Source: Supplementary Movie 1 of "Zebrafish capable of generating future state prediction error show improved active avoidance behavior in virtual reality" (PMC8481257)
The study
The authors hold awake adult zebrafish by the head in a tank surrounded by four displays. Tail beats move the displayed scenery, and fish are trained to swim forward or stay depending on wall colour, with a mild electric shock for errors. Activity in the telencephalon is recorded by two-photon microscopy.

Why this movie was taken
It shows the raw calcium signal the system captures during the task. Excitatory neurons carry the calcium sensor G-CaMP7 (camk2a:gal4, vglut2a:gal4, UAS:G-CaMP7; pigment-deficient nacre or casper fish, skull unopened); brighter grey means higher calcium. Three panels show the left hemisphere at three focal planes 16 µm apart: surface (left), middle, deep (right). Anterior is up, lateral left, medial right. Each plane is 384.9 µm wide; all three take about 0.3 s, so frames may repeat. The imaged area includes parts of the dorsal pallium (Dc, Dl, Dm), but nothing is labelled in the frames. No clock or scale bar; trial type, shock times and playback speed are not stated.

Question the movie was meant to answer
What does the calcium signal of telencephalic neurons look like over time at each of the three depths while the fish is in the task?

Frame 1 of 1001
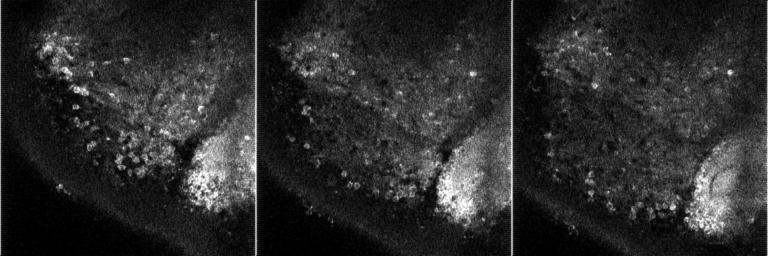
The system is the left pallium of an awake adult zebrafish, viewed through the intact skull. Its excitatory, glutamatergic neurons carry G-CaMP7: when a neuron fires, calcium enters through voltage-gated channels and the sensor brightens, then fades over a second or so as calcium is cleared. In fishes the pallium is everted, so many cell bodies lie near the outer, ventricular surface and send processes into central neuropil. Here somata line the posterolateral margin, many as rings because the sensor is largely excluded from nuclei, while finer, diffuse signal inside the margin is probably mostly dendrites and axons. A dark cleft sets off a densely labelled posteromedial territory, packed with somata at its posterior edge at all three depths; it may belong to Dm, but the frame cannot assign it.

In other work, Dm and Dl are compared with mammalian amygdala and hippocampus, and pallial circuits support learned avoidance. The experiment asks how these populations behave as the fish uses wall colour and visual feedback from its tail beats to avoid shock.

At this moment signal is uneven, with a few very bright somata among dimmer neighbours. Those cells could be active, but strong expression would look the same; only changes over time can separate activity from resting brightness.

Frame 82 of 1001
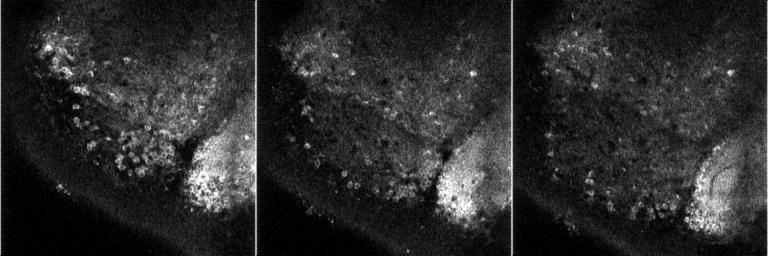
Individual pallial neurons fire here in repeated bouts, each on its own schedule, rather than the whole population. In the surface plane, a neuron just lateral to the dark cleft, at the medial edge of the neuropil, brightens strongly within the first 25 frames, its partial ring filling in, then dims to below its starting level by about frame 50 and partly recovers. Its neighbours stay near their earlier brightness and the tissue keeps its position, so this is most likely a calcium transient: probably a burst of spikes lets calcium in, then pumps and buffers clear it.

An anteromedial cell-sized spot brightens near that peak in the middle plane, fades, then returns more strongly around frame 61. It follows the same course at the matching place in the deep plane, so it is probably one cell or an upright process. A deep soma just lateral to the posteromedial territory flares and fades every few frames throughout.

The dense posterior somata of that territory stay bright, suggesting strong expression or high resting fluorescence. Such sparse firing would let separate cells carry different signals, but nothing here ties these events to wall colour, movement or shock.

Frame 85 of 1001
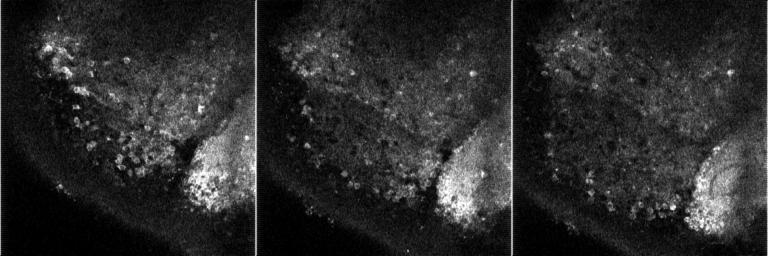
Three excitatory neurons, one at each depth, brighten within a few frames of each other while most of the pallium stays near its earlier brightness. The surface neuron at the medial edge of the neuropil, the one that fired strongly near the start, brightens again and stays bright. A frame or two later the soma just lateral to the posteromedial territory in the deep plane changes from a faint ring to a nearly solid bright disc, and a cell-sized spot inside that territory lights up in the middle plane. Both are still visible at the end.

Abrupt onsets in tissue that holds its position fit spike-driven calcium entry followed by slower clearance. The middle-plane event also shows that the brightly labelled territory can produce calcium changes above its high baseline.

The deep soma has been flaring every few frames, and the middle-plane spot had already brightened a few frames earlier, so neither is switching on for the first time. With cells that fire this often, one near-coincidence is weak evidence for common input; independent firing explains it as well.

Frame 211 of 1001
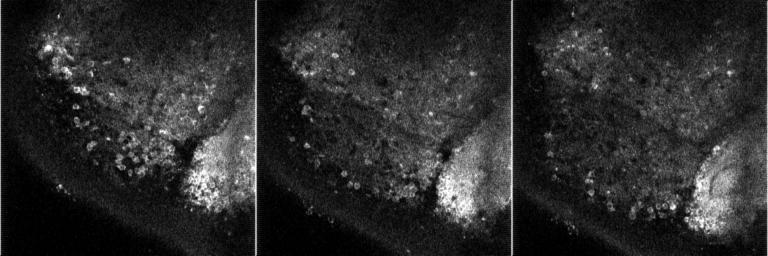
Individual pallial neurons show repeated bouts of activity, each on its own schedule. The surface neuron at the medial edge of the neuropil, anterior to the cleft, fires at least five times, near frames 87, 107, 135 and 155 and again at the end, sinking towards the surrounding neuropil in between. Fading and return in tissue that holds its position fit renewed spiking after calcium clearance, and show that this cell's earlier brightness was not simply strong expression.

The deep soma beside the posteromedial territory is faster still, flaring to a solid disc and dimming every few frames. This weakens the idea that one lasting shared input drives both. The anteromedial spot stays bright in the middle and deep planes until about frame 110, then returns only in short bouts. Around frames 100-107 an anterolateral deep cell and a second deep cell at the neuropil border brighten together, which hints at a shared input between those two. The middle-plane spot inside the territory flashes several times and fades.

The dense posteromedial somata keep their high baseline. The faint stray light outside the brain stays constant, so the displays probably do not change, and this scattered firing is likely the pallium's activity between task events.

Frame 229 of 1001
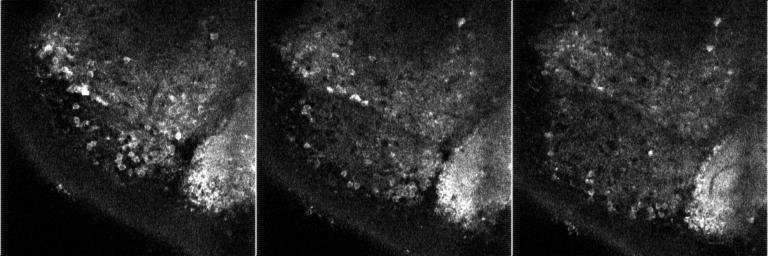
Neurons that had mostly been firing on separate schedules give way to a nearly synchronous burst in a selected group. Until just before the end, only scattered cells fluctuate. Then a row of closely spaced somata in the lateral surface plane brightens sharply, with a matching row in the middle plane and only a faint hint in the deep plane. The middle-plane row follows the edge between brighter anterior and darker posterior neuropil, perhaps a border between pallial zones. A cell just lateral to the cleft, a surface cell in the medial neuropil, a spot in central deep neuropil and far anterior medial cells at two depths brighten too.

The anteromedial spot and the deep soma beside the posteromedial territory dim meanwhile, so this is not a general rise in excitability.

About two frames earlier, the empty background outside the brain darkens slightly and abruptly at all three depths. The likeliest cause is less stray display light: in the study's demonstration of a trial, walls are white between trials and coloured during them. The burst therefore probably answers a wall change at trial start. The tissue shifts by less than 1 µm, so tail beats may begin too, and I cannot separate vision from movement.

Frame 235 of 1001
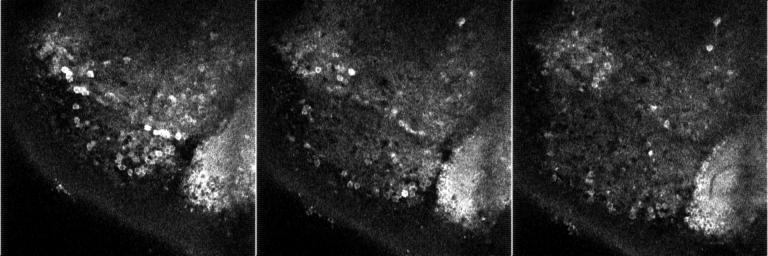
The burst turns out to be the opening of a staggered recruitment along the boundary between the anterior neuropil and the more posterior tissue, so "nearly synchronous" described only its first phase. Lateral somata fire first. A compact lateral group in the deep plane then flares and soon dims, so the burst does reach that depth. Next, several adjoining somata just lateral to the cleft light up within a few frames in the surface plane and stay bright, and last a short medial chain brightens along the middle-plane border.

Meanwhile the original middle-plane row fades and neighbours just anterior to it brighten, while a few posterior somata fill in. Most surrounding rings hold position and sharpness, favouring calcium entry over a shift of focus. The stray light stays at its lower level, so the probable trial continues.

Activity probably passes between cells through local excitation, or shared input reaches them with different delays. A smooth travelling wave is less likely, because one cell beside the cleft was already bright and the stretch between the surface rows stays dim.

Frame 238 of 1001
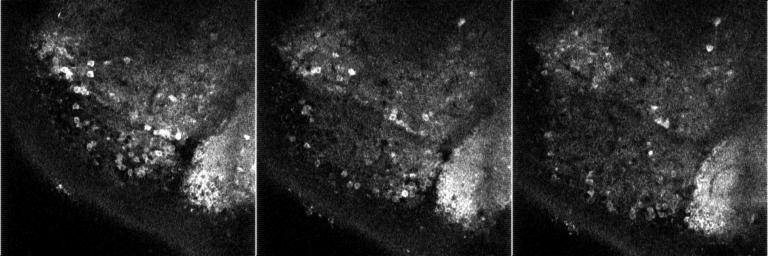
Recruitment spreads medially and deeper while the first cells quieten. Within one frame, a cell at the medial side of the posteromedial territory, previously a faint spot, lights up sharply in the surface plane and is still bright at the end. So activity now appears on both sides of the cleft, although the territory's dense posterior somata keep their usual brightness. Along the boundary, two small groups in the middle plane brighten anterior to the fading medial chain, and a deep-plane cell near the same border grows from a dim ring into a solid patch.

The row beside the cleft stays bright at first, then most of its cells begin to dim while its most medial cell remains strong; the lateral surface somata also weaken. This fits calcium being cleared as spiking slows, with new cells joining. Resting rings between the active cells keep their place and sharpness, so a shift of focus is an unlikely cause. Common input with different delays, or synaptic relay, could link these cells, and their independent firing remains possible.

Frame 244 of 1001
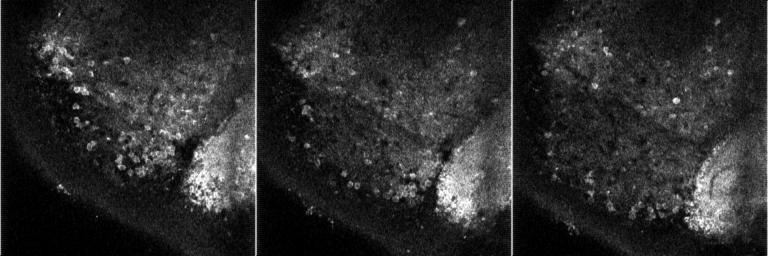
The burst along the neuropil boundary ends, and the pallium returns to scattered firing. Its cells quieten at different rates. The surface row beside the cleft thins first, while a pair of posterior middle-plane somata near the posteromedial territory brightens, one only briefly. The middle-plane chain and the deep patch at the border then sink into the neuropil, as expected when spiking stops and calcium is pumped out.

The row's most medial cell, the surface cell of the medial neuropil and the far anterior medial cells have been bright since the burst began, and they fall together at the very end. The surface neuron nearer the cleft that fired early in the movie is a different cell and stays dim throughout. The joint fall comes just as the stray light outside the brain returns to its earlier level, which suggests that the walls have turned back and the drive to these cells has ended. A fall over a few frames fits calcium clearance.

A deep-plane neuron anterior to the border meanwhile turns from a ring into a solid disc, so the quietening is selective: some cells fire as the probable trial ends.

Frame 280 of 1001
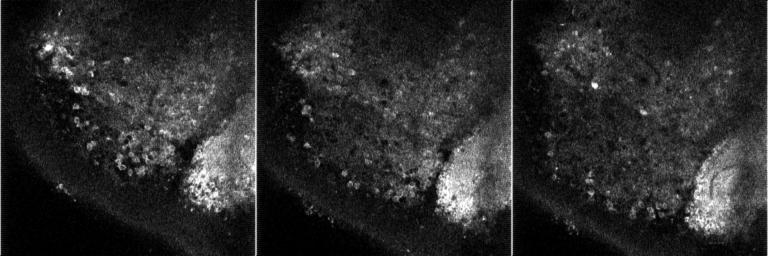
The pallium alternates between two small sets of neurons, and the cells that burst along the boundary stay quiet. The deep neuron anterior to the border goes dark first. The anteromedial spot then brightens in the middle and deep planes together, while the deep soma beside the posteromedial territory flares to a solid disc; both are quiet again by about frame 267. The spot sits at the same place at both depths, so it may be one cell or an upright process.

As they fade, the stray light outside the brain drops abruptly again, this time slightly further than during the burst, so the walls probably change to a different colour. Within a few frames two deep cells switch on, one anterolateral and one near the border, and both stay bright for most of what follows; the border cell dims first. An anterolateral surface soma that had dimmed during the burst is bright again.

Resting rings keep their place, so these are calcium changes. Different cells now answer the two light levels, which suggests that the pallium distinguishes wall colours, or what the fish does under each; a single episode of each cannot show this.

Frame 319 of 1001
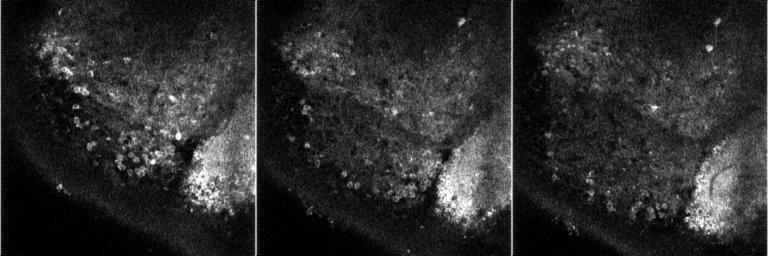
Much of the set that took part in the large burst lights up again, in a second and smaller recruitment. First, the anterolateral and border deep cells go quiet as the stray light recovers. The anteromedial spot then brightens in the middle and deep planes, holds, and goes dark; the deep soma beside the posteromedial territory and an anterolateral surface neuron flare briefly meanwhile.

The stray light then drops to about the level seen in the burst. Within a few frames the same cells return: a boundary cell at matching places in the middle and deep planes, the surface cell of the medial neuropil, two posterior surface somata, a small central deep cell and the far anterior medial cells. Last, the soma beside the cleft fills brightly, showing a short anterior stalk. A thin thread joins the two anterior deep cells, probably a calcium-filled process.

Resting rings hold position, so spike-driven calcium entry is likeliest. The lateral rows of the first burst do not join, and the dense posteromedial somata barely change. Chance is a poor explanation for the same cells firing together at the same light level; they are probably driven by that wall colour or by the swimming it calls for.

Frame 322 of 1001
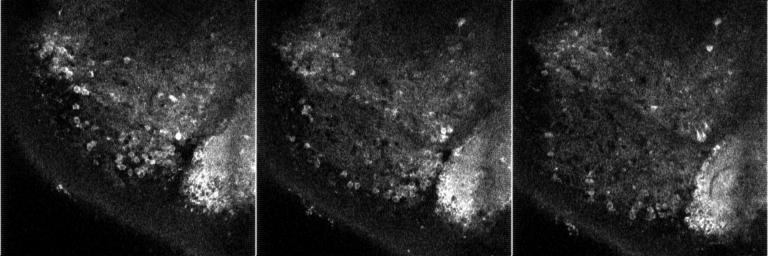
The second recruitment now draws in a compact group of neighbouring neurons beside the cleft, deeper than the surface soma that lit just before. Within a frame or two about three adjoining somata, barely visible before, light up in the middle plane at the anterior lateral lip of the cleft. Short, streak-like signals appear at the matching place in the deep plane, probably the lower parts or calcium-filled processes of the same cells. Both signals persist while the surface soma stays bright.

The cleft holds its position, so spike-driven calcium entry is likelier than tissue movement. Meanwhile the deep boundary cell weakens and the most anterior medial cell dims slightly, while the other far anterior cell keeps its brightness; the thread between them becomes faint.

This tight group was almost silent in the first burst, so it is not simply part of the recurring set. The stray light is still low, so the group joins late in the probable trial. Shared input or mutual excitation could recruit these neighbours, perhaps around an event such as a tail beat or a shock, but neither is shown.

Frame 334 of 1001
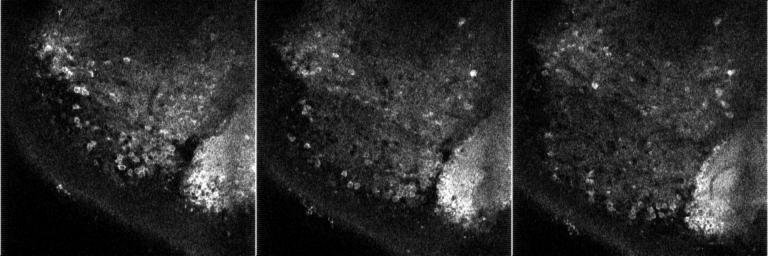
The second recruitment ends after one last exchange of active cells, and firing moves to the anteromedial spot and scattered neurons. As the deep streaks beside the cleft fade, two adjoining ring-shaped somata brighten just anteromedial to them, while the middle-plane group dims. The new rings show that separate deep neurons join too, not just lower parts of the middle-plane cells. The deep boundary cell rebounds at the same time, with its match in the middle plane, so it probably fired again. A posterior middle-plane soma near the cleft, also active in the first burst, flashes too.

All this falls within a frame or two of the stray light returning to its brighter level, so these late cells probably mark the end of a trial: the wall change itself, or a shock if the fish failed. Within a few more frames the whole set goes quiet, as expected when spiking stops and calcium is cleared.

The anteromedial spot then lights up in the middle and deep planes and persists, and an anterolateral deep cell brightens weakly and briefly. Resting rings hold position, so this is a change of active cells.

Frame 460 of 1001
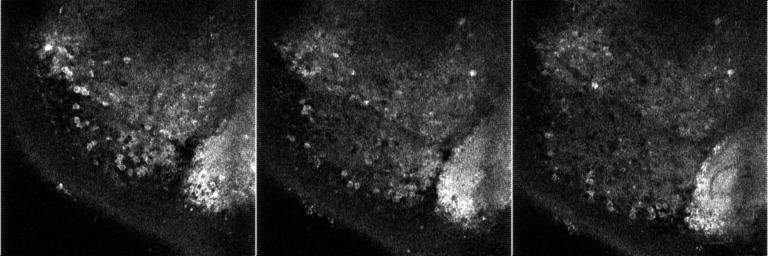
The pallium now runs through a regular cycle: the anteromedial spot shines, then goes dark while one of two other sets is active, three times in all. Each time, the stray light outside the brain drops as the spot fades, about every 43 frames, and recovers before the spot returns.

In the first two episodes, near frames 349-369 and 393-411, the light falls to the shallower level and the burst set fires again: the surface neuropil cell, soma beside the cleft, posterior surface somata, far anterior medial cells and the small central deep cell. A posterior middle-plane soma flashes as each ends. In the third, from about 435, the light settles lower; the burst set stays silent, and the anterolateral and border deep cells fire together, with a medial middle-plane cell. Somata of the lateral boundary then brighten in the surface plane, followed by a middle-plane boundary cell.

Resting rings and the dense posteromedial somata stay unchanged, so this is firing rather than a shift of focus. The two sets probably represent two kinds of trial, while the spot belongs to the time between them. Whether they encode wall colour, the planned action or movement cannot be told.

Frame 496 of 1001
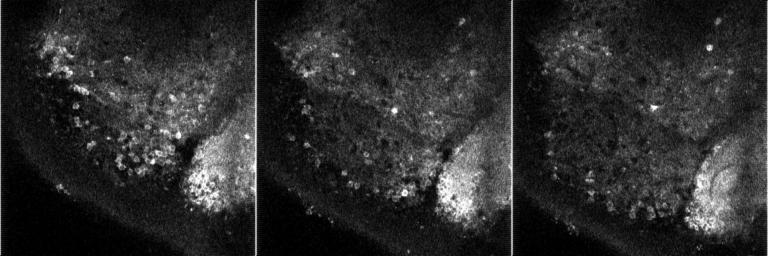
A second, weaker wave of firing passes along the neuropil boundary, and then the recurring burst set answers another probable wall change. Early in the interval, boundary somata brighten in turn from lateral to medial in the surface and middle planes until about frame 469, continuing the activity of the lateral row. The stray light is at its brighter, between-trial level, so this sweep does not need a trial to trigger it.

The anteromedial spot then shines while the deep soma beside the posteromedial territory flares. Near frame 479 the stray light drops to the shallower level and the spot vanishes. In its place appear the surface neuropil cell, soma beside the cleft, posterior surface somata, far anterior medial cells, the small central deep cell and the boundary cell in both deeper planes.

The members follow separate courses: the central deep cell peaks within a few frames and fades, whereas the boundary and posterior cells keep brightening to the end. Such independent kinetics, with resting tissue unchanged, show real calcium signals and suggest that different cells cover early and late parts of the episode.

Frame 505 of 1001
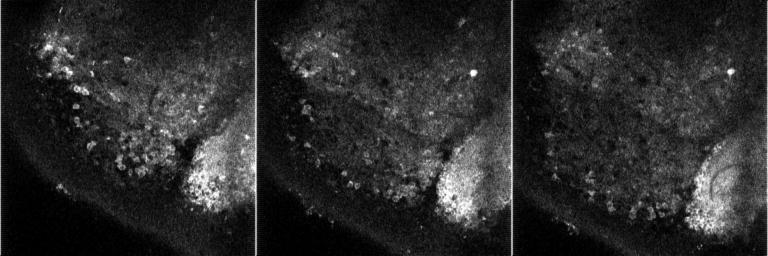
The recurring burst set switches off and the anteromedial spot takes its place, just as the stray light returns to its brighter, probably between-trial level. The members drop out at different speeds. Within a few frames the soma beside the cleft and the far anterior medial cells almost vanish and the surface neuropil cell and posterior surface somata dim, while the spot reappears in both deeper planes. A posterior middle-plane soma flashes at the switch, as it has at the end of earlier episodes of this set, so it may signal the end of the trial or its outcome.

The boundary cell instead fades gradually in both deeper planes, still visible after the spot returns and then sinking into the neuropil. That graded decline fits calcium clearance after spiking stops. An anterolateral spot flashes in the surface and middle planes around frame 501, probably one cell seen at both depths.

Resting structure is unchanged, so the exchange is a handover between neurons. The dense posteromedial somata hold their high baseline. The spot's rise could follow the return of white walls, or relief from the drive that kept it silent during the trial.

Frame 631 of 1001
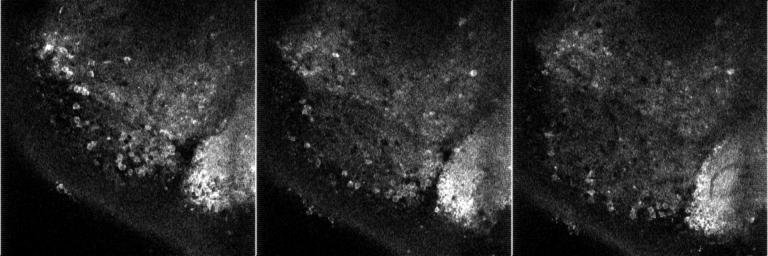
The cycle continues with one burst-set episode and two anterolateral episodes. Each begins within a few frames of a drop in the stray light outside the brain, and the anteromedial spot vanishes each time and returns as the light recovers.

In the first, from about frame 521, the far anterior medial cells, surface neuropil cell, soma beside the cleft and posterior surface soma fire again, but the boundary cell barely responds, so membership varies from trial to trial. The posterior middle-plane soma flashes as it ends. In the next two, near frames 565 and 607, the light falls further and the anterolateral and border deep cells flare with a medial middle-plane cell, while the burst set stays silent. The border cell lags in the second.

Between episodes the deep soma beside the posteromedial territory flares with the spot. A single posterior middle-plane soma brightens late and fades, as expected for a brief burst followed by clearance. The dense posteromedial somata keep their high baseline. A consistent match between light level and set makes chance pairing unlikely: the two sets probably report which kind of trial the fish is in.

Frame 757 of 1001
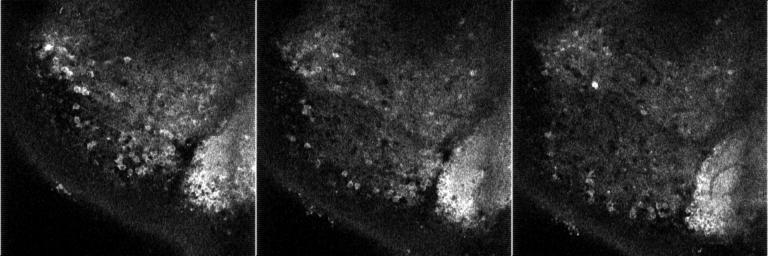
Three anterolateral episodes follow one another, and a third sweep of boundary firing runs into the last of them. Near frames 651 and 693 the stray light drops to its lower level, the anteromedial spot vanishes, and the anterolateral and border deep cells flare and fade; the spot and the deep soma beside the posteromedial territory return in between.

From about frame 723, before any light change, lateral surface somata and middle-plane boundary cells brighten in succession. By frames 735-741 the activity has reached more anterior surface somata, a middle-plane group, a larger deep cluster and one more medial middle-plane cell. The anterolateral deep cell fires with this cluster about two frames before the light drops near 737, then stays bright with the border cell through the episode. By the end it alone remains strong.

The boundary neurons therefore ignite as a group both between trials and at trial onset, which favours local excitation or an internal state over a purely visual trigger; anticipation of the next trial is possible but a guess. The spot and anterolateral cell overlap only for a frame or two as one replaces the other.

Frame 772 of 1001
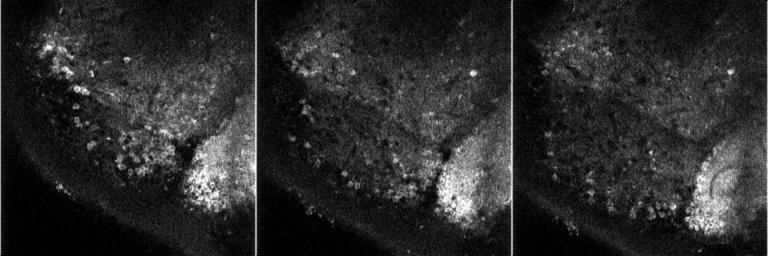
The anterolateral episode ends, and after a quiet stretch a small group deep beside the posteromedial territory switches on. The last strong deep cell fades within a few frames of the stray light returning to its between-trial level, as expected for calcium clearance, and the anteromedial spot brightens in the middle and deep planes and stays bright, as after every earlier episode.

By the end, a short chain of small deep spots lights up lateral to the posteromedial territory, and the deep soma beside that territory, the one that flares between episodes, fills to a bright disc. A middle-plane soma brightens at the same place as one of the spots, so at least part of the chain may be upright cells or processes that cross both planes. The chain could otherwise be one calcium-filled dendrite or several small cells; no continuous link is visible.

The rest of the tissue keeps its structure, making firing likelier than a shift of focus. The stray light stays bright, so this event belongs to the time between trials and no wall change explains it.

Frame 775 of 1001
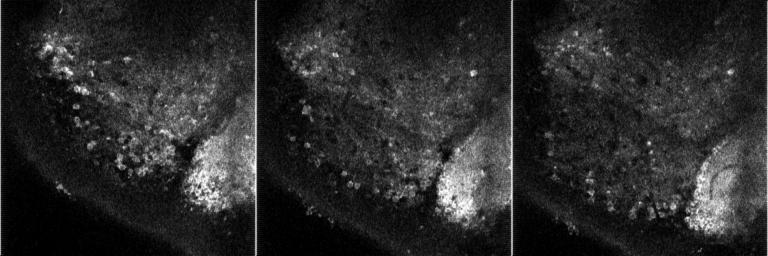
The active site steps anteriorly, by about 14 µm, within the short chain of deep spots lateral to the posteromedial territory. A new bright spot appears just anterior to the former leader, which dims but stays visible at its own position, while the more posterior members are now faint. A small middle-plane spot brightens at the place matching the new leader. Because the deep soma beside the territory keeps its place and brightness, the tissue has not simply slid sideways.

Posterior members lit first and anterior ones last, at fixed sites and over only a few frames. If the chain is one dendrite, calcium is rising in a more anterior segment; if it is several small cells, each may be exciting the next. A shift of focus is a poor explanation, because resting tissue around the chain is steady and the middle plane shows a matching forward step.

Elsewhere activity stays sparse: the anteromedial spot persists, slightly weaker, and the dense posteromedial somata hold their high baseline. The stray light shows no wall change.

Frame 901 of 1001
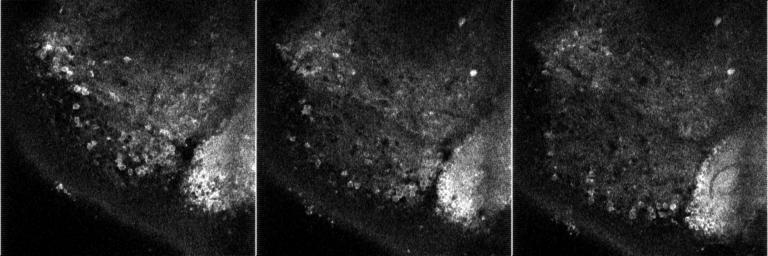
Both trial-related sets fire one after the other within a single episode, and then each fires alone. When the stray light drops near frame 779, the anteromedial spot vanishes and the burst set lights up: the surface neuropil cell, posterior surface somata, far anterior medial cells and, strongly, the boundary cell. About ten frames later, as the light has fallen to the lower level, most of these fade and the anterolateral and border deep cells switch on, remaining bright until the episode ends. In the study's demonstration of a trial, blue walls turn red once the fish swims to its goal, so this is probably a trial in which the fish reached safety and the pallium followed the change of colour or outcome.

The posterior middle-plane soma that has flashed at the end of earlier burst-set episodes stays dark here, but flashes as the next one, near 823-839, ends. It may therefore report failure or shock, although a delayed response to white walls is possible.

Near 865 the lower light level brings the anterolateral and border cells alone. Between episodes the spot and the deep soma beside the posteromedial territory return, and the dense posteromedial somata keep their high baseline.

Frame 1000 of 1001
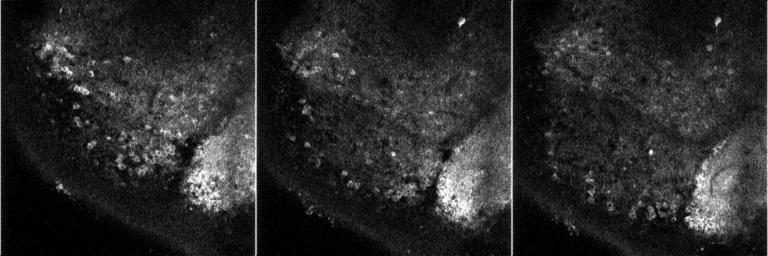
The pallium ends the movie still alternating between its three states. When the stray light drops near frame 909 the anteromedial spot disappears and the burst set fires: the surface neuropil cell, soma beside the cleft, far anterior medial cells and a small central cell visible in the middle and deep planes. That cell lies well posterior to the boundary cell, which responds only weakly here. The posterior middle-plane soma flashes as the episode ends, with a weak return of the middle-plane somata at the lip of the cleft.

The spot then returns several frames before the deep soma beside the posteromedial territory, so these two mark the time between trials with different delays. Near 953 the light falls further and the anterolateral and border deep cells flare; the posterior middle-plane soma brightens moderately here as well, so it is not exclusive to the other trial type. In the last frames the light drops to the shallower level and the burst set, including the small central deep cell, begins again.

Resting structure stays the same through these exchanges and the dense posteromedial somata hold their high baseline. The sets therefore reflect changing activity that follows the probable trial type, whether through colour, planned action or movement.

